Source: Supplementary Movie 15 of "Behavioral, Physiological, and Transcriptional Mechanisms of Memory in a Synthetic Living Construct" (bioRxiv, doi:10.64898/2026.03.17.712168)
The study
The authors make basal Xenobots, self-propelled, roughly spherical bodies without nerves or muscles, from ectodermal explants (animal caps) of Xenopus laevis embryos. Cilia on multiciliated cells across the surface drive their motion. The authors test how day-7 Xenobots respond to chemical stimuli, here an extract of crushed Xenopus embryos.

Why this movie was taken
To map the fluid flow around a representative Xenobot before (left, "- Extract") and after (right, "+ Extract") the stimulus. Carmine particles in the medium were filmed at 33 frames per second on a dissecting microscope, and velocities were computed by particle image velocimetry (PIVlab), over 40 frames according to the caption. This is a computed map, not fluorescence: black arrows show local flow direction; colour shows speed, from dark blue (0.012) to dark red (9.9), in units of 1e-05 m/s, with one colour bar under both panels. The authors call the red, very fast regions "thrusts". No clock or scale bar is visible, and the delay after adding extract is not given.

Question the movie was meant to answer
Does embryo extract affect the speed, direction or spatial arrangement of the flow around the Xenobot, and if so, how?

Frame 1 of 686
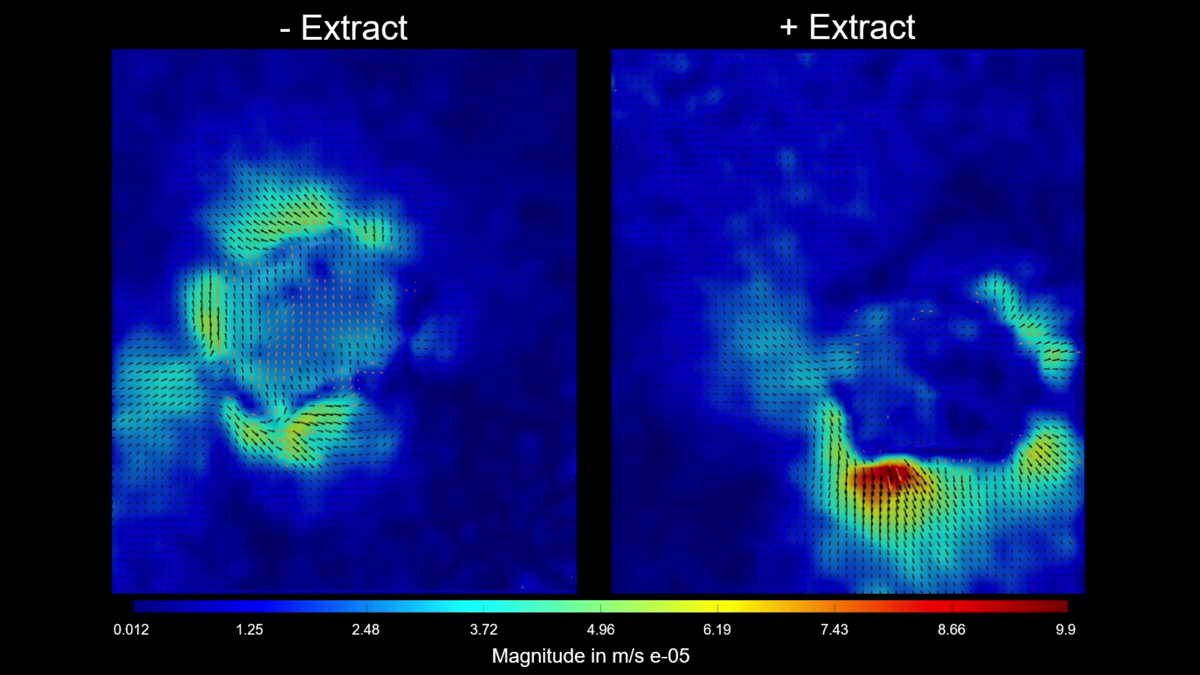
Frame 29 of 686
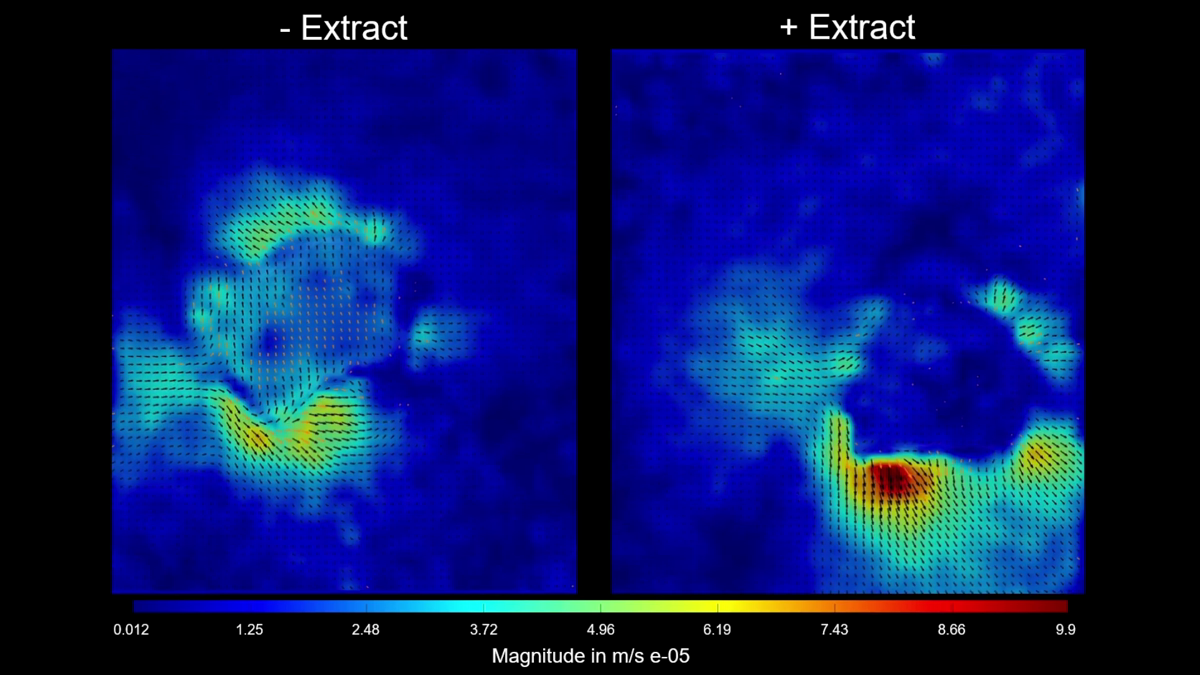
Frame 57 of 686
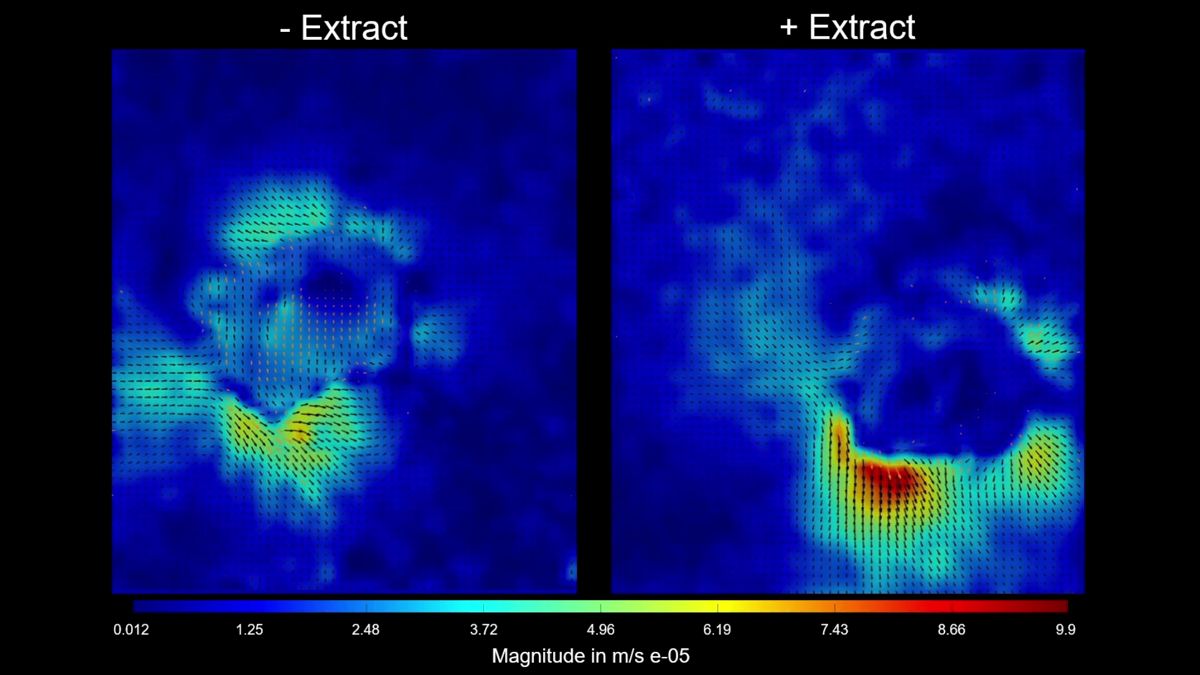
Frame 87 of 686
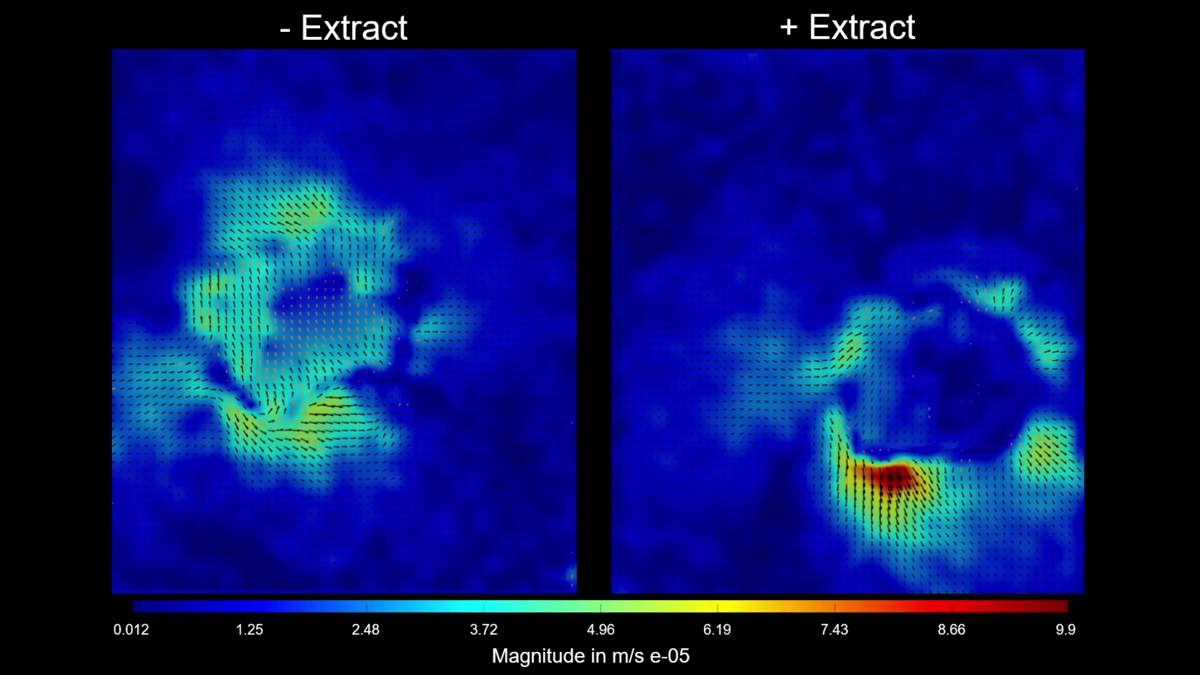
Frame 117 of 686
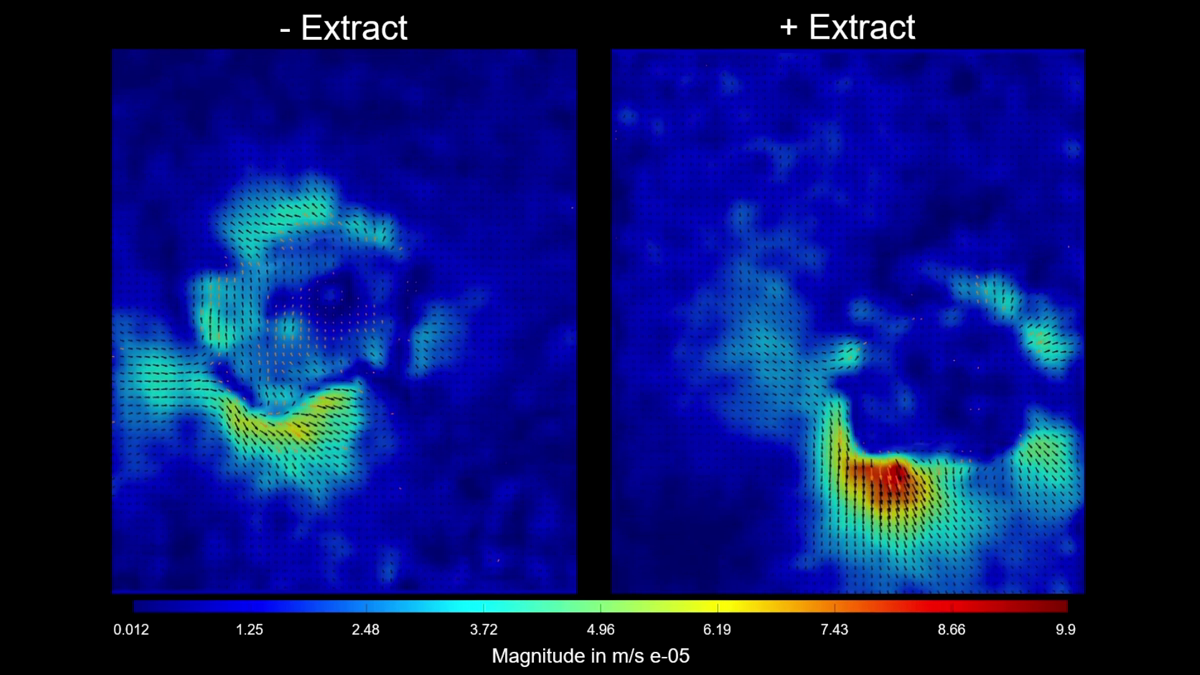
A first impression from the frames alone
The thrust leaves perpendicular to the body edge and is fastest right against it, so its driving cilia may lie on the upper or lower face, not on the visible margin. Seen: in essentially every map the fastest water abuts the treated body's outline and its vectors point straight out, while the tissue behind the edge stays nearly dark. Established: ciliary strokes mainly drag water along a surface, so a local patch on a vertical margin should give edge-parallel flow. A perpendicular jet needs either currents converging from both sides in the plane, or water swept over or under the body and leaving past its silhouette. One adjoining edge does feed the thrust, but no matching fast stream converges from the other side. Inference: the 'margin pump' of the notes may be the exit of a sweep over a face that cannot be tracked against dark tissue. Extract could then act on many cells out of view, or a slight roll could bring such an exit into focus.

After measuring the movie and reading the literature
Xenobot jet seems fed from outside the plane
In one extract-treated Xenobot the strongest jet points nearly straight out from the body's edge, and most of its water has no visible source in the filmed plane; it may come from over or under the body, but the edge strip where it appears is too thin to resolve well and untreated Xenobots have similar jets.

The treated Xenobot expels a strong jet from its flat lower margin. The first reader saw it leave straight outward and proposed that its cilia lie out of view. The first part holds. In 45 of 46 maps of this one body the fastest water points within 30 degrees of the edge normal, median 17. The peak lies about two arrow spacings off the edge. Arrowheads in Fig 3E point outward, and tracer tracks in Movie 13 agree.

The second part needs depth: focal series, a side view or a map of cilia. None was available, so which cells drive the jet is untested. What can be tested is whether in-plane flow supplies the water. In a wide box that includes the visible left stream and starts just inside the edge, over half the outflow lacks an in-plane source in 46 of 46 maps, 74% on average. The left stream supplies about 11-24%, nothing enters from the right, and further out the jet loses water in 46 of 46 maps. The stated refutation, near-zero divergence at the base, was not met.

Several measurements weaken this. The source is confined to one or two PIV cells: moving the box start 18 px outward leaves 16% unexplained. Oblique jets in other panels also show large unexplained outflow, 48-102%, so the imbalance is not a signature of straight jets. The jet rises over 15 px, more slowly than the 8 px of the edge-parallel stream beside it, and not the sharp step expected at a silhouette; over all panels the widths hardly differ. The left stream varies with jet outflow (Spearman 0.51), so it feeds the jet or shares its driver. A thin hidden layer would need about 35e-5 m/s on both sides, below known Xenopus cilia tip speed.

I therefore give 0.6 to supply mostly from outside the plane, and about 0.35 to cilia on a face. Margin cilia beating downward, with the slide turning the stream, would look the same.

Extract is not needed for straight jets: 4 of 6 jets measured in three untreated Xenobots lie within 30 degrees of normal. This Xenobot's two jets before extract lay 61 and 71 degrees off, so its geometry changed, but in one body that may have rolled.

The paper plots these jets and credits cilia across the whole surface; I found no account of their angle, mass balance or depth. Surface-normal ciliary flow is known in corals. What remains is a modest caution: thrust speed in one plane need not report cilia at the visible margin.

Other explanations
1. PIV edge bias or a thin unresolved tangential layer feeding the jet: 0.3. One 8.4 px cell each side would need about 35e-5 m/s, four times the measured peak; Xenopus cilia tips reach about 1 mm/s. For: the narrow source strip and high unexplained values at oblique jets. Against: no spreading stream seen on the right side.
2. Margin cilia beating up or down, turned outward by the slide: within the 0.6 for out-of-plane supply, about 0.25. Untested; same map expected.
3. Visible two-sided in-plane convergence as main supply: under 0.05; side inflow nil. One-sided feeding of a minority share is seen.
4. Body motion mistaken for flow: 0.03; tissue 0.4e-5 against 9.5e-5 m/s.
5. Extract as the cause of straight jets: not supported; 4 of 6 untreated jets in 3 of 3 Xenobots lie within 30 degrees. A roll of this body between recordings is untested.

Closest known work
Nearest opened: PMC7616087 (passages), side views of Xenopus epidermal multiciliated cells. Same cell type; each acts as a vortex, flow becomes parallel to the skin with height, tips about 1 mm/s. Differs: embryo flank, seen from the side, no jets.
PMC7200650 (passages): coral cilia make vortices carrying water toward and away from tissue. Same principle, different animal.
PMC12015265 (passages): basal Xenobots and their transcripts; passages returned contain no flow map.
PMC9417179 (not opened, abstract): artificial cilia driving flow toward or away from a surface.
Left as new: only the in-plane mass balance of Xenobot jets, in one treated body with three untreated for comparison.

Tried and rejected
Two-sided in-plane convergence: side inflow nil. Extract-specific straight jets: 4 of 6 untreated jets qualify. Rise width as a test of a jet emerging past the silhouette: not decisive, and in this body against a sharp step. Counting orange vectors in the movie: mask also caught the orange colour band, discarded. Small rotated boxes give over 100% unexplained because water leaves through the sides; used only to compare movies. The '- Extract' outline is irregular because moving tissue is tracked, so its balance and angles are less certain. Closure check rests on one edge-parallel stream (arcer bottom), imbalance about 2-20% depending on the box.

